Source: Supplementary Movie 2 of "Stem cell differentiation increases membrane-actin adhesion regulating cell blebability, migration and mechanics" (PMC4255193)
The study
The authors use human bone marrow mesenchymal stem cells, either undifferentiated or cultured for 7 days in chondrogenic medium with TGF-β3, to study how the cell membrane is attached to the underlying actin cortex and how this relates to cell mechanics.

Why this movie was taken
It is one of five example movies of single cells under micropipette aspiration. A trypsin-detached cell in suspension (left) is held at the mouth of a glass micropipette (right; inner diameter about 7–8 µm, coated to reduce friction and adhesion). In this test a step suction pressure of 7.7 cm of water (0.755 kPa) is applied and the cell is watched for 180 s. Single-panel brightfield, no fluorescent marker. The methods give one image every 2 s; there is no printed clock or scale bar, and the exact frame at which suction begins is not stated. Whether this cell is undifferentiated or differentiated is not stated.

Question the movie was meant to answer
How do the cell contents and the cell edge inside the pipette behave over time under constant suction?

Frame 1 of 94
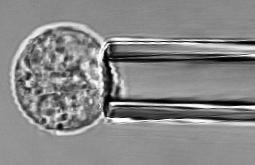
A human bone marrow mesenchymal stem cell, freed from its substrate by trypsin, has rounded up in suspension, as expected when adhesions and stress fibres are lost and the actomyosin cortex pulls the surface toward a sphere. Under the plasma membrane, that thin contractile cortex carries most of the surface tension; linker proteins such as ezrin, radixin and moesin, together with membrane-cortex adhesion more generally, hold the bilayer to it. Suction pulls on this composite. If the attachment holds, membrane, cortex and cytoplasm should creep into the pipette together as a viscoelastic body; if it fails, membrane should peel away as a bleb filled with clear, organelle-poor fluid, until new cortex forms beneath it.

At this moment the cell seals the mouth and only a shallow cap has entered, reaching about 3 µm, less than one pipette radius, judging from the stated bore. The cap's edge is uneven and extends further along one wall. The body remains nearly spherical, roughly 19 µm across, and granules, probably vesicles and other organelles, fill it almost to the rim, with no evident bleb outside. The small cap could reflect the holding pressure or the first response to the step; this frame cannot separate them, nor show whether membrane has left cortex.

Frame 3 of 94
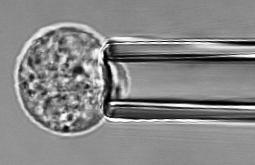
The cell has now yielded to the suction: its surface advances about 1 µm into the pipette, to roughly 4 µm or about one pipette radius. Nearly all of this happens in the last 2 s image interval, so the pressure step probably took effect then and the earlier cap mostly reflected holding. The uneven front becomes a smooth dome, as expected when pressure pulls folds taut and surface tension rounds the edge. The rear of the cell moves toward the mouth by a little under 1 µm, so the body is drawn along as well. Granules shift, and a dark one appears near the mouth, perhaps by moving into focus.

Behind the new thin rim lies a paler crescent, with a second arc close to where the front stood before. This could be early membrane separation from a lagging cortex, with fluid filling the gap, or simply a curved, still organelle-poor cap seen in projection. Whether granules follow will help distinguish them.

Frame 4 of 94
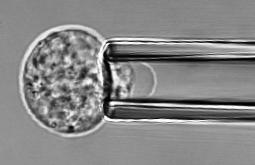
The membrane has now probably torn free of its cortex at the tip, and suction is inflating a bleb. In one 2 s interval the cell edge jumps nearly 5 µm, to about 9 µm inside the pipette, while the granular cytoplasm stops at roughly 5 µm, just past the edge's previous position. The gap of about 4 µm is clear, as expected if cytosol filters through the cortical actin mesh while organelles are held back. A faint, fairly smooth arc caps the granules, probably the cortex left behind; its continuity favours detachment over a wide cortical rupture, though brightfield cannot show actin. A bilayer stretches only a few percent, so the new surface presumably comes from unfolded membrane and membrane flowing over the cortex.

The body also follows, its rear moving almost 1 µm mouthward, so cortex and cytoplasm deform too, but far less than the freed membrane. Granules now occupy the earlier pale crescent, so that crescent alone was not proof of separation.

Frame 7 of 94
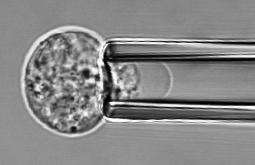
The bleb keeps growing, but far more slowly than when it burst out. The membrane front moves from about 9 to 12 µm inside the pipette over 6 s, roughly 1 µm per image interval compared with nearly 5 µm in the interval before. The sudden release has become a steadier creep, probably limited by cytosol filtering through the cortical mesh and by the drag of membrane peeling from its linkers or flowing past them.

The granular cytoplasm advances only about 1 µm, so the clear space widens from about 4 to 6 µm. A faint arc still caps the granules and none spill past it, which supports a continuous, sieve-like cortex that is itself yielding slowly. The cell's rear follows by about 0.5 µm as contents enter the pipette. The added tongue surface, roughly 70 µm², is several percent of the cell's apparent area, so membrane reserves are probably still being drawn in. Nothing yet suggests that a new cortex is pulling the bleb back.

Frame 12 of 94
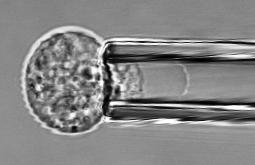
The bleb is still lengthening under constant suction, but its growth keeps slowing, while the cortex-bound cytoplasm creeps far less. The membrane front moves from about 12 to 15 µm inside the pipette over 10 s, its steps falling smoothly from roughly 0.75 to 0.45 µm per image interval. The granules advance only about 0.7 µm, so the clear space widens from about 6 to 8 µm, and no granule crosses their blunt boundary. This favours a cortex still intact enough to sieve cytosol from organelles.

The rear of the cell no longer moves measurably, but the body narrows: its diameter falls by nearly 2%. The volume it loses, roughly 4–5%, is about what the bleb gains, so the bleb is probably being filled with the cell's own cytosol. In blebbing zebrafish germ cells, likewise, total volume stays constant while cytoplasm moves into the bleb [PMC6391022]. Since the cell edge first jumped, the tongue has gained about 250 µm² of surface. The shrinking body yields part of this; the rest is still far beyond elastic bilayer stretch.

Slowing could reflect rising membrane tension as reserves deplete, greater drag on membrane flow, or early cortex rebuilding beneath the bleb. Without retraction or granule refilling, these remain unresolved; the rippled front matches distortion of the glass.

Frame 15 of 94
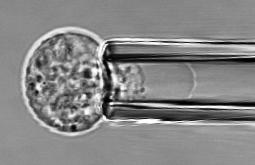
The bleb is still creeping forward while the cortex behind it yields only slightly. The membrane front moves from just under 15 to about 16 µm inside the pipette over 6 s, in steps of about 0.46, 0.46 and 0.41 µm. That continues the smooth slowing of the previous interval, with no jump or arrest. The granule boundary advances by about 0.2–0.3 µm, so the old cortex is probably still creeping under the load, and the clear space widens to about 9 µm. A small dark granule becomes plainer at the boundary but does not enter the bleb, so the cortex probably still filters cytosol from organelles.

The tongue gains roughly 30 µm² more surface, part of it given up by the body, which keeps narrowing. Membrane supply is not yet exhausted. Some 22–24 s have passed since the burst. In spontaneously blebbing cells, expansion typically stops after 10–30 s and an actin cortex then reforms inside the bleb [PMC4632591]. A thin new cortex could therefore be forming here, but if so it is not yet strong enough to stop the advance against constant suction.

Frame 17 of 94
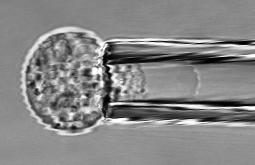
The bleb keeps lengthening and slowing gently while the cortex continues to hold the organelles back. The membrane front advances about 0.75 µm over 4 s, or just under 0.4 µm per image interval against 0.44 before, to nearly 17 µm inside the pipette. The granule boundary, including its dark marker granule, creeps only about 0.1 µm, so the clear space approaches 10 µm and nearly all the advance comes from membrane and filtered cytosol.

The small drop in speed fits the same smooth deceleration since the burst, as expected when a driven membrane relaxes toward a balance. It does not call for a new event, and it does not separate a shrinking membrane reserve from drag on membrane flowing past its linkers, since either would slow the front gradually. The tongue still gains about 17 µm². Some 26–28 s after the burst, any new cortex under the bleb is still too weak to arrest it. The ragged, flatter front is not evidence of actin assembly, because the glass and cell rim are distorted in the same way.

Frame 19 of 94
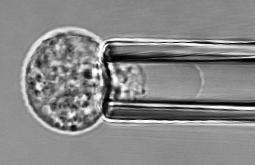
The bleb is still growing while its tension-bearing membrane holds a smooth cap and the old cortex keeps the organelles in place. The membrane front advances about 0.6 µm over 4 s, to roughly 17.5 µm inside the pipette. At about 0.31 µm per image interval it has slowed a little further, continuing the gradual decay. With the glass now sharply resolved, the front appears as an even dome, which confirms that its earlier raggedness was distortion and suggests that surface tension still rounds the tip.

The granular cytoplasm moves by less than 0.1 µm, so the clear space reaches about 10.5 µm. A thin, rounded arc caps it, with the same dark granule still at its edge. This continuous outline strengthens the case for a cortex that sieves cytosol, although brightfield cannot identify actin. About 30 s after the burst, the tongue still gains some 15 µm² of surface, probably from flowing or unfolding membrane and from the narrowing body. Any rebuilt cortex has not stopped its advance.

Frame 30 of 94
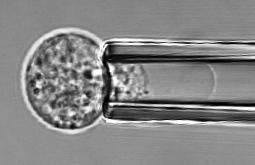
The bleb is still lengthening, but ever more slowly at the same suction. The membrane front creeps about 2.4 µm over 22 s, to nearly 20 µm inside the pipette, averaging about 0.2 µm per image interval. Its steps fall from about 0.3 to a little over 0.1 µm. The front is still following one gradual decay, its remaining distance shrinking with a time constant of roughly 27 s. No sudden new resistance is needed: a limited membrane supply, drag as membrane is drawn past its linkers, or actin slowly stiffening the bleb could all give this course.

The old cortex creeps too: its arc and the dark granule at its edge advance together by about 0.4–0.5 µm, much less than the membrane. The clear space therefore widens to about 12 µm, still without visible granules, so organelles remain held back. The body keeps narrowing, by another 2% in diameter, while total cell volume changes little, so its cytosol and some of its surface are passing into the tongue. About 52 s after the burst, there is no retraction; any rebuilt cortex may be slowing the bleb, but has not reversed it.

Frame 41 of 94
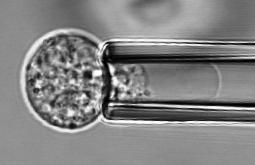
The bleb is approaching a plateau: the same suction now draws out very little new membrane. Its front advances about 0.9 µm over 22 s, to roughly 20.5 µm inside the pipette. That is about 0.08 µm per image interval, a third of the previous rate, with no jumps or retraction. The tongue gains only about 20 µm² of surface, against roughly 55 µm² over the preceding 22 s.

The old cortex, which had crept slightly, now barely moves: its arc and edge granule shift by about 0.1 µm, so the clear space widens only through the front. The blurred shadow crossing the bleb is an out-of-focus object, probably another cell drifting past, not entering organelles.

The cap keeps its curvature, but the bore sets that curvature, so it does not report tension. As flow through the old cortex slows, pressure in the bleb can rise toward that of the cell body and load the membrane more, with no change of shape. The slowing therefore fits a dwindling supply of membrane from the body, rising membrane tension, or a young cortex beginning to share the load. About 74 s after the burst, actin rebuilding is plausible but remains invisible here.

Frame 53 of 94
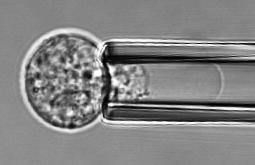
The old cortex has probably begun to let an occasional granule through: the first one seen in the bleb appears late in this interval, about 92–94 s after the burst. It shows beside the dark spot at the arc's edge, lies 1.5–2 µm beyond the arc and shifts by nearly 2 µm in 2 s, then is lost, perhaps by leaving focus. Until then the bleb was clear, once the passing shadow had gone. One small, fleeting granule is weak evidence, but its place next to the arc suggests it came from the cytoplasm.

The bleb meanwhile has almost stopped growing. The membrane front advances only about 0.4–0.5 µm over 24 s, to about 21 µm inside the pipette, or roughly 0.04 µm per image interval, down from 0.08. That adds about 10 µm² of surface.

This near-stall favours a limit on force or membrane supply. Filtration through the old cortex and drag on flowing membrane both depend on movement, so they could set the pace but not hold a stationary front. Membrane tension must carry most of the load, perhaps as tension evens out across the cell and linkers pin what remains, or a thin new cortex shares it. The arc still holds, so the cortex sieves overall, and the front shows no retraction.

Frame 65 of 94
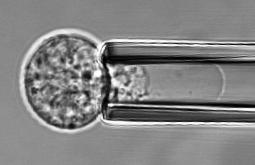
The old cortex is now leaking a few granules: after the single one seen earlier, several small particles enter the bleb from about 106 s after the burst. They emerge beside the arc, near the dark cluster at its edge, whose outer part fades as they appear. Within a few seconds some lie 6–7 µm beyond the arc. They wander separately, by about 1 to nearly 4 µm in 2 s if their identities are followed correctly, and turn from bright to dark as their focal depth changes. Such wandering suggests Brownian motion in thin, watery fluid rather than a gel. No similar particle appears in the pipette ahead of the membrane, which supports their being inside the cell.

Most organelles stay packed behind the arc, so it still sieves overall. Specks just ahead of the dark cluster make a small gap there plausible. In other blebbing cells, the old cortex disassembles as a new one forms under the membrane; that could be beginning here.

The membrane front advances only about 0.3 µm in 24 s, nearly a balance. Since it does not surge, leakage through the old cortex is unlikely to be what limits growth; membrane tension, perhaps helped by new cortex, better explains the stall.

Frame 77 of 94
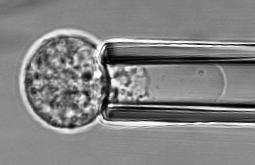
The cell is now close to holding the suction in balance, while the few granules loose in the bleb diffuse through its fluid. The membrane front still creeps, gaining about 0.25–0.3 µm in 24 s. With so little net inflow, hardly anything should carry particles toward the tip, and one vesicle-like particle indeed wanders back and forth, moving about 0.5–1.5 µm every 2 s. It ends nearly 10 µm beyond the old cortex. Such steps give a rough diffusion coefficient of 0.1–0.2 µm²/s, which suits a vesicle several tenths of a micrometre to 1 µm across in fluid a few times thicker than water. Any new actin is therefore probably confined to a thin layer beneath the membrane rather than filling the bleb.

All the particles remain behind the front, which strengthens the case that they are inside the cell. Their number stays small, and the arc and packed organelles hold their place, so the old cortex leaks slightly but has not collapsed. About 146 s after the burst, there is still no retraction.

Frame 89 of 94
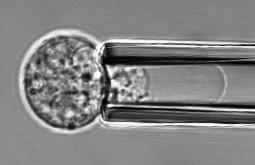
The bleb and the suction are now in balance: the membrane front advances by no more than about 0.1 µm in 24 s, with no retraction, and the old cortex's arc and packed organelles hold as well. From Laplace's law, supporting 0.755 kPa across this bore takes about 1.5–2.5 mN/m of surface tension, below the 6–9 mN/m at which pure lipid vesicles rupture within a minute [PMC9040846], so the stretched bleb can hold without bursting. Membrane alone could carry this, or share it with a thin new cortex. About 170 s after the burst, that cortex, if present, does not shorten the bleb.

Loose granules still move through the fluid. One near the front takes a step of more than 3 µm in 2 s, larger than its earlier steps, though it could be another granule coming into focus. Such steps remain plausible for Brownian motion in thin cytosol. It ends near the wall within about 3 µm of the tip, while others probably leave focus. This argues against a thick actin gel there, and the small number in view suggests the old cortex still retains most organelles.

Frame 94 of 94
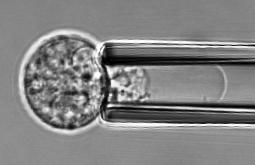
The cell ends the test in balance with the suction, its membrane still far ahead of the old cortex. The front holds at about 21 µm inside the pipette, and the arc and packed organelles hold at nearly 8 µm. About 180 s after the burst, there is no retraction or granular refilling, so any new cortex is too weak to pull the bleb back.

What still moves is the fluid's sparse cargo. One granule, if it is the same one throughout, leaves the wall, wanders within a few micrometres of the tip and returns, taking steps of about 1–3 µm every 2 s. Its contrast flips as it changes focal depth, and other granules fade, probably for the same reason. With the front still, this undirected motion fits Brownian diffusion in thin cytosol.

Overall, the attachment failed abruptly and the membrane then crept to a plateau, while the old cortex deformed little and, despite slight leakage, retained most organelles.

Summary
The suspended stem cell resists suction with a membrane anchored to a contractile actin cortex. The step probably took hold at about 4 s (frame 3), when the surface entered one pipette radius. By about 6 s (frame 4) the membrane had probably detached: the edge jumped from about 4 to 9 µm while granular cytoplasm stopped near 5 µm. The resulting bleb filled with clear fluid, presumably cytosol filtered through the old cortex, seen as a faint arc capping the organelles. The front then slowed smoothly, with a time constant of roughly 27 s, reaching 15 µm by 22 s, nearly 20 µm by 58 s and 21 µm by 104 s. Meanwhile the body narrowed from about 19 to 17.5 µm across, so total volume stayed nearly constant and the bleb was filled from the cell itself. Organelles crept only to nearly 8 µm. A first granule appeared in the bleb at about 98 s and several more from about 112 s, but the front neither surged nor retracted. From about 150 s the cell held near balance, with membrane tension, perhaps helped by new cortex, opposing the suction until 186 s.

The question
Under constant suction, the contents and edge separate. The edge jumps nearly 5 µm in one interval, creeps with steadily declining speed and plateaus near 21 µm. The granular contents advance briefly, slow early and stay nearly still at 7–8 µm, leaving about 13 µm of almost organelle-free bleb. Frames 3–4 show the separation, frames 4–53 the decelerating creep and frames 65–94 the plateau. In the companion movie of a cell without a bleb, the granules follow the edge closely, so the clear gap does mark a bleb. For this cell, the movie answers the question clearly. It answers the cause only partly: brightfield makes membrane–cortex detachment likely, but cannot show actin, exclude a small cortical rupture or reveal new cortex. One cell of unstated differentiation status cannot show how attachment changes with chondrogenesis.

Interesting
The old cortex seems to persist for 180 s, and no second bleb forms. In many blebbing cells a new cortex retracts the bleb within 1–2 min [PMC4632591]. In aspirated stem cells imaged with LifeAct, a new cortex forms at the bleb's leading edge and further blebs follow in most cells [PMC4769141]; three companion movies also show repeated blebs. Here suction may outweigh contraction, or assembly may be weak. Persistence of a barrier is fairly certain, its being actin probable. Test: image LifeAct and membrane dye together, then release the suction and look for retraction.

The tongue gains roughly 400 µm² after frame 3. The shrinking body gives up about 170 µm² of that, so the visible surface as a whole grows by only about 240 µm², roughly a fifth. That part must come from stored membrane, so the plateau may reflect its depletion. I am moderately sure. Test: raise pressure stepwise, deplete caveolae, or pre-swell cells to unfold membrane.

Granules appear in the bleb only late, near the arc, and wander freely. This could mean small gaps opening as the old cortex turns over. None appears ahead of the membrane, so I am fairly sure they are inside the cell, less sure of the cause. Test: track labelled organelles and sized fluorescent beads, with jasplakinolide to stabilise actin.

